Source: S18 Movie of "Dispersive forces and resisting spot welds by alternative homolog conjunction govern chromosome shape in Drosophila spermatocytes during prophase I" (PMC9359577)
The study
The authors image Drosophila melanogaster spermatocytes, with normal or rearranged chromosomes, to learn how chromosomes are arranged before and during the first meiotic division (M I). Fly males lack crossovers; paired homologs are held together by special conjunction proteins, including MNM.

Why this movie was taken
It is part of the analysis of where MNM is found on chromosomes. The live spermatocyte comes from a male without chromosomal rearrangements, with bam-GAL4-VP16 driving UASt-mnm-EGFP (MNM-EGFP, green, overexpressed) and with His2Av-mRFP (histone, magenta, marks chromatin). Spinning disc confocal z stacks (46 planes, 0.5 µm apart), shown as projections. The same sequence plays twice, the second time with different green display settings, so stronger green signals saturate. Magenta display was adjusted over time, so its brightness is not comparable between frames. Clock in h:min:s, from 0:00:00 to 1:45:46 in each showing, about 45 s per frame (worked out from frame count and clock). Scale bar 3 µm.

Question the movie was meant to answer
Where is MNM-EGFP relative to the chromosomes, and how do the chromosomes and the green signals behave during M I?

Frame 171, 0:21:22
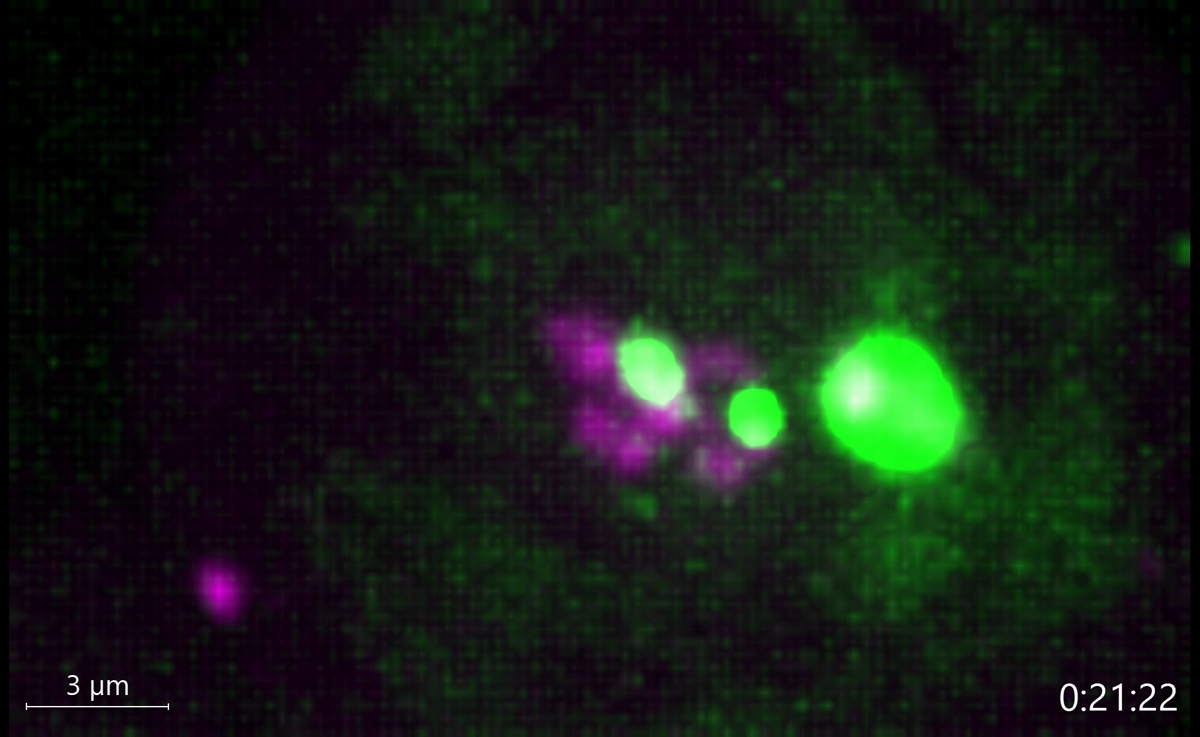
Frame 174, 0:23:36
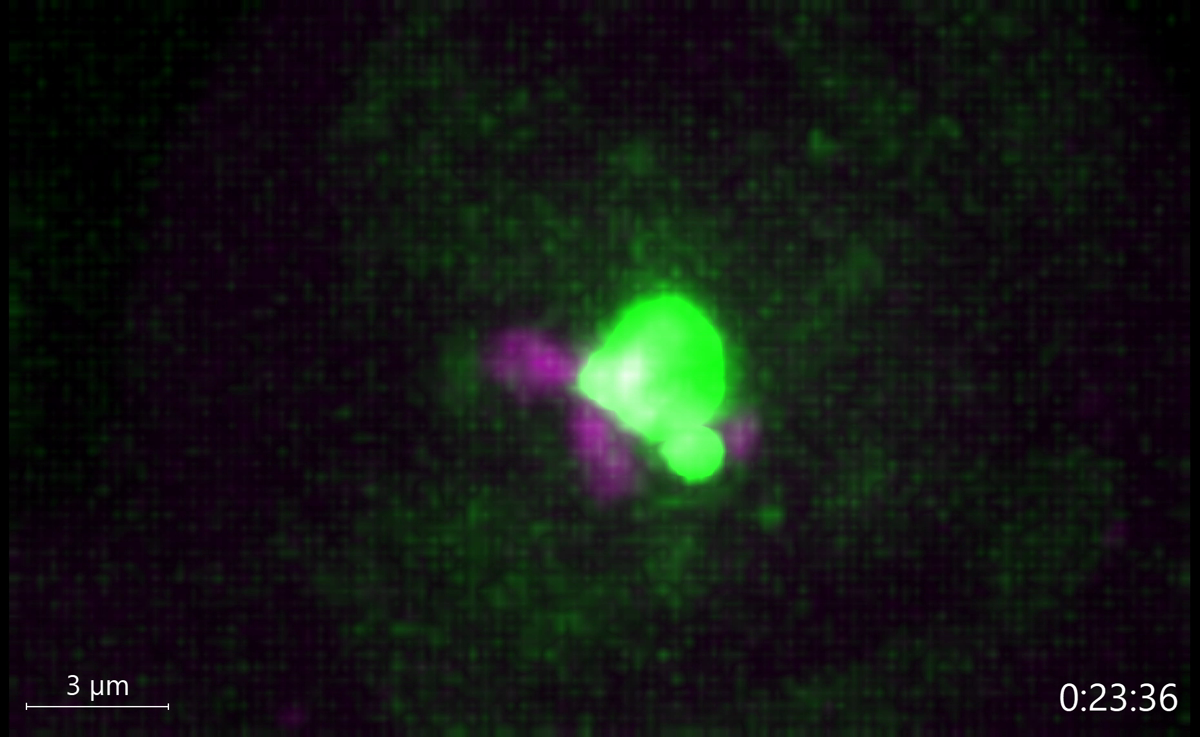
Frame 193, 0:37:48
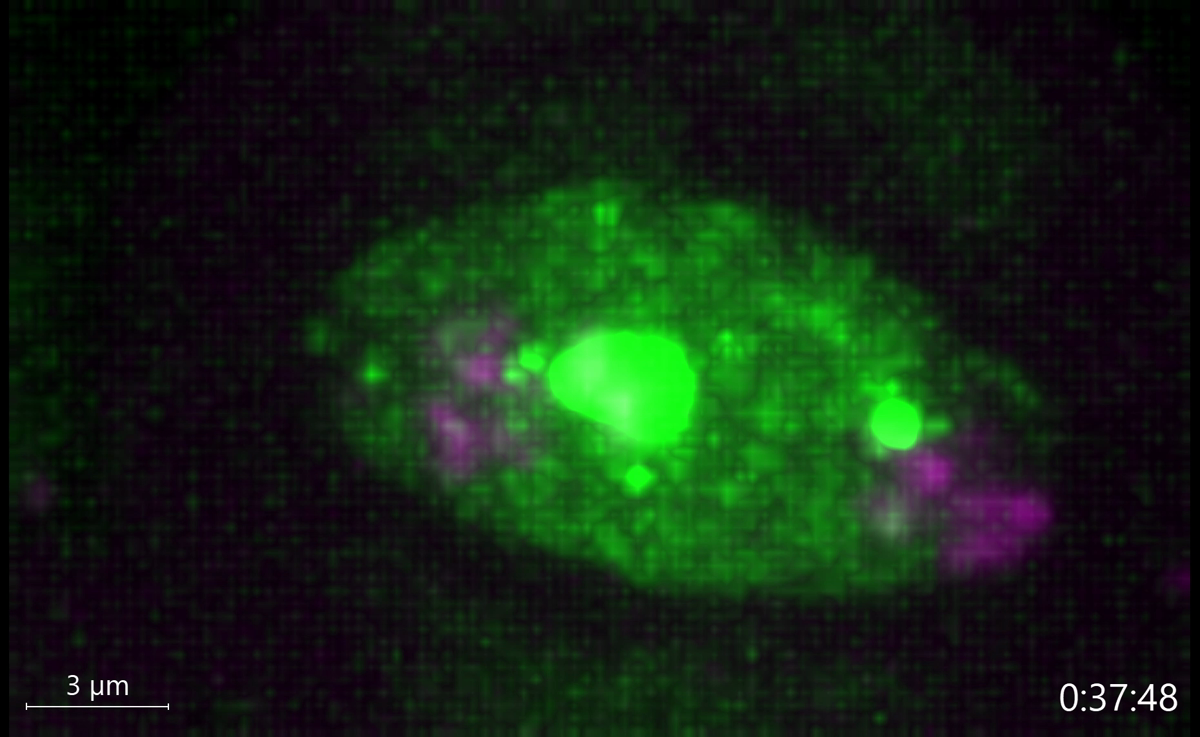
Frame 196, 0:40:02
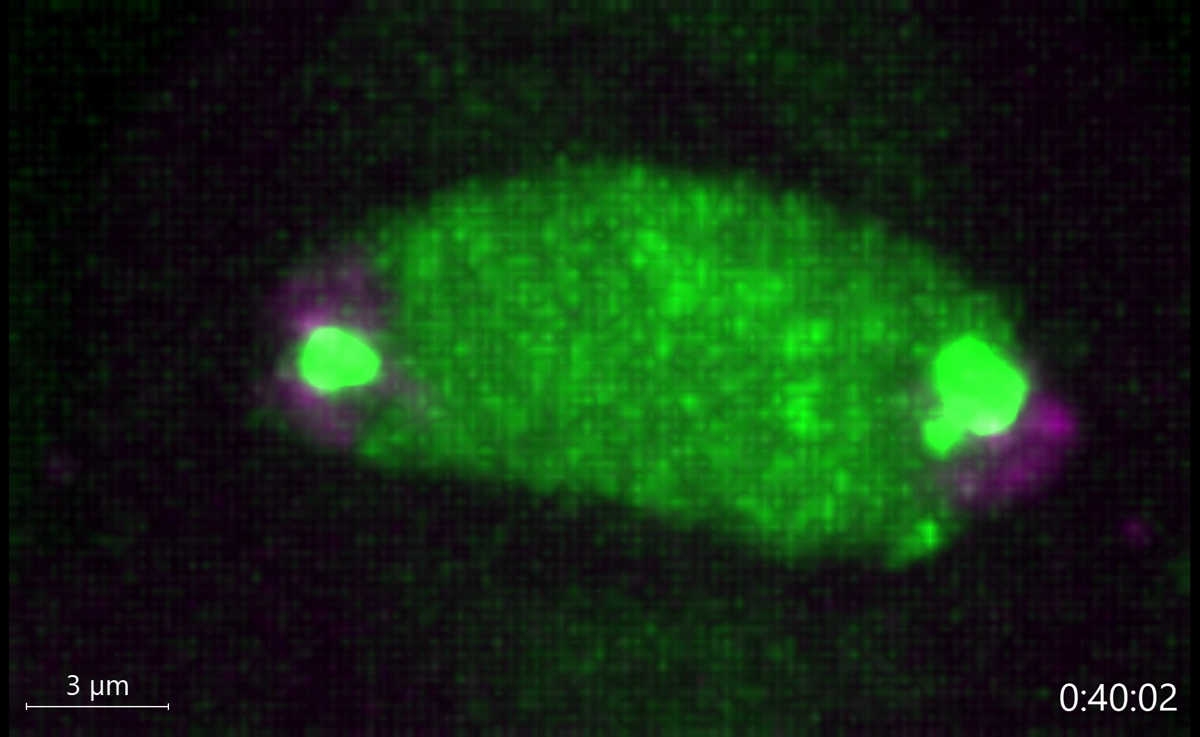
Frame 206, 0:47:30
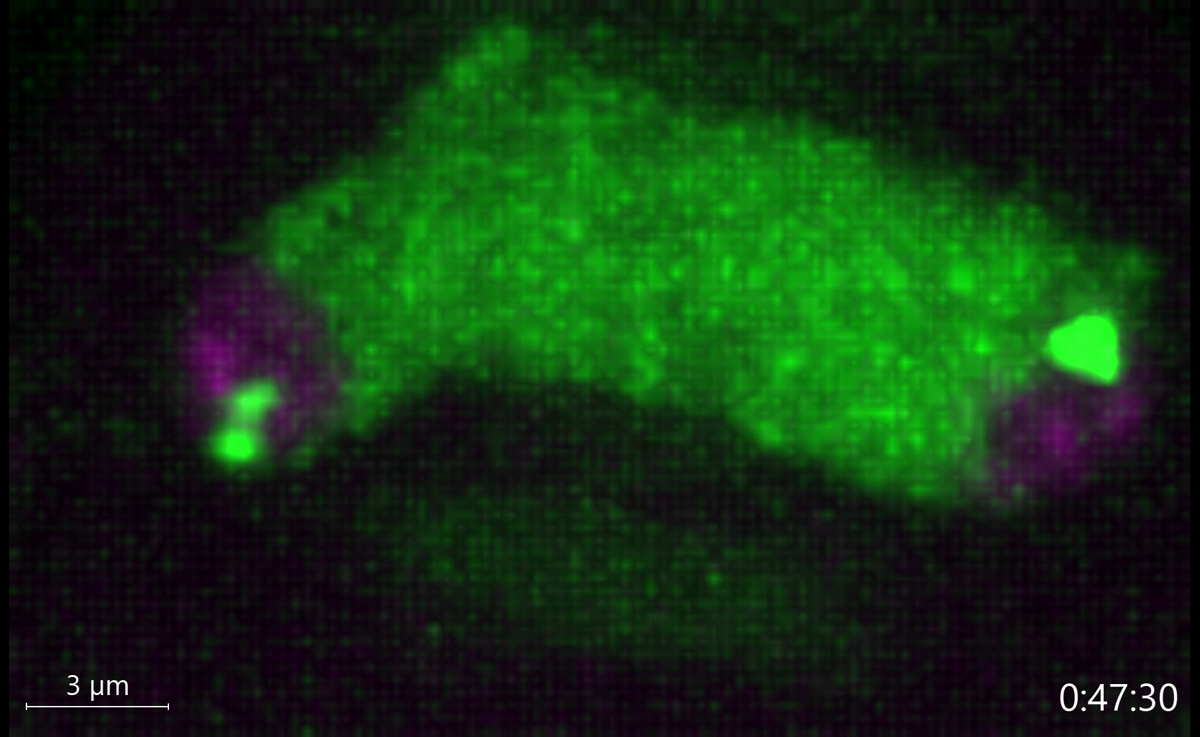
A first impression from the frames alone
Largest MNM deposit lags in anaphase I, stretches into a necked bridge, snaps, and one portion recoils fast toward its pole. Seen: at 0:37:48 the other chromatin is already about 10 µm apart while the body still lies between the groups with histone overlapping it. It becomes two lobes with a neck, and by 0:39:17 each portion is at a chromatin group, one having crossed about 7 µm within a frame and tapering poleward. Known: overexpressed MNM-EGFP on X-Y was reported to stretch, with slight sex chromosome lag. Inference: a cohesive, viscoelastic MNM deposit can bear spindle load after other linkages have failed, and stored tension drives the recoil.

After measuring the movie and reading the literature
Sticky X-Y clump splits late during division
In one fly sperm-forming cell making too much of a protein that glues paired chromosomes, the large clump on the X-Y pair splits later than the other chromosomes and its bigger part reaches one pole within 45 seconds, much like the stretching and slight sex-chromosome lag that the same laboratory described in 2019.

In fly males X and Y have no crossover; a protein glue including MNM holds them. Here MNM-EGFP is overexpressed and forms a body about 2 um wide, which the paper's still of this cell labels XY. The reader saw it lag in anaphase I, neck, snap and recoil. What follows is one event in one cell.

First, what could not be shown. The snap and recoil fall between frames, and the neck is not settled. Green between the lobes falls to 22 above background; blur predicts about 13 or 31, depending on which side of the larger lobe is the reference. The broad neck of the second showing is clipping of the same images. There are no X or Y labels, and no other opened movie contains MNM.

The late split is real. With the chromatin groups 9.4 um apart, the body still lies between them, lengthened to 2.6 x 1.4 um. One frame later, at 12.0 um, it is two unequal lobes; one frame after that, each lobe is at a group, and the larger has moved 6.8 um in 45 s. Chromatin groups move at most 2.2 um per frame. Total green falls from 2.23M to 0.94M units over four intervals, so the deposit is dissolving as it divides.

The likely biology is ordinary. Separase opens the glue at anaphase onset, excess MNM takes longer to clear, and the spindle pulls X and Y apart while some remains; this cause is inferred, not tested here. The same laboratory wrote in 2019 that overexpressed MNM-EGFP left on X and Y results in stretching of the dot and a slight sex-chromosome lag, and in 2020 that splitting of the X-Y pair is delayed and a fading UNO dot divides into two remnants. Some X-Y lag is reported without MNM overexpression. The source paper's figure skips these minutes, and S2 and S3 Figs do not show the split.

A viscoelastic body storing tension is not excluded. The X-Y site foci are stable in FRAP, the step is fast, and a lagging dot of unknown identity in S9, without MNM, moves at only about 1.3 um/min. But one step gives no recoil curve, and kinetochore fibres could also do it.

One lead remains. Left/right histone is 1.38 just before the last step and 1.04 after it, while the right lobe carries only a faint histone spot. Most sex-chromosome chromatin may have been on the left before one chromosome crossed late.

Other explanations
1. Ordinary X-Y lag with the deposit as passive passenger, about 35% as main cause of the lag. For: X-Y lag without MNM overexpression is reported (PMC5957430); PMC7529252 calls delayed splitting characteristic; a dot lags in S9. Against: the deposit changes shape and splits along the pole axis. Can coexist with the main explanation. Untested: dose comparison.
2. Fast step driven by kinetochore fibres, not recoil, about 50%. For: the lobe ends at its group. Against: 6.8 um in 45 s exceeds every group step in this cell (2.2 um or less), and the lagging dot of S9, of unknown identity, moves at only about 1.3 um/min. Untested: X-Y speed without MNM.
3. Elastic or viscoelastic recoil of the deposit or of stretched pairing-site chromatin, about 25%. For: speed, taper, possible faint link. Against: no kinetics, no straight thread found.
4. The right lobe is a chromatin-poor MNM fragment shed from the bivalent, about 10%. For: little histone in frame 53. Against: right-hand histone rises by 142k in the same step.
5. Display artefact, under 5% for lag and split; it does explain the broad neck of the second showing.

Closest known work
PMC6538143 (opened), the nearest: in mnm(l) cells X and Y start to segregate while considerable overexpressed MNM-EGFP remains, 'resulting in stretching of the MNM-EGFP dot and a slight lag of sex chromosome separation' (Fig 4E, S1 Movie, which I could not view). Same protein, tag and event; driver and background differ. Left as new here: only the unequal split, the 6.8 um step and the one-frame histone imbalance, each 1 of 1 event.
PMC7529252 (opened): MNM-EGFP loss starts as autosomes move, with X-Y lagging slightly; the fading UNO-EGFP XY dot splits into two remnants that go with the sex chromosomes; non-cleavable UNO blocks X-Y separation while autosomes separate.
PMC5957430 (opened): X-Y separation lags somewhat in M I without MNM overexpression.
PMC4847790 (opened): separase is needed for MNM release; X-Y bridges when it is depleted.
PMC9767379 (opened): XY-site foci do not recover in FRAP in S5 cells; stable, but no mechanics measured.
PMC7405647 (abstract only): elastic tethers in crane-fly anaphase; at telomeres, a different structure.

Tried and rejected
Two showings as two events: rejected, same images. Saturated bridge of frame 194 as proof of a neck: rejected. My own first-draft statement that blur alone explains the green between the lobes: withdrawn, since the answer depends on which side of the lobe is the reference. Straight thread from right lobe to right group: none, with an added-line control for sensitivity. X-Y nondisjunction: not favoured; left/right histone is 1.02-1.13 in frames 54-66 and about 1.0 in frames 110-138, but a passing rise to about 1.3 near frames 78-86 is unexplained. Testing X-Y lag in S3 and S8: not resolved.

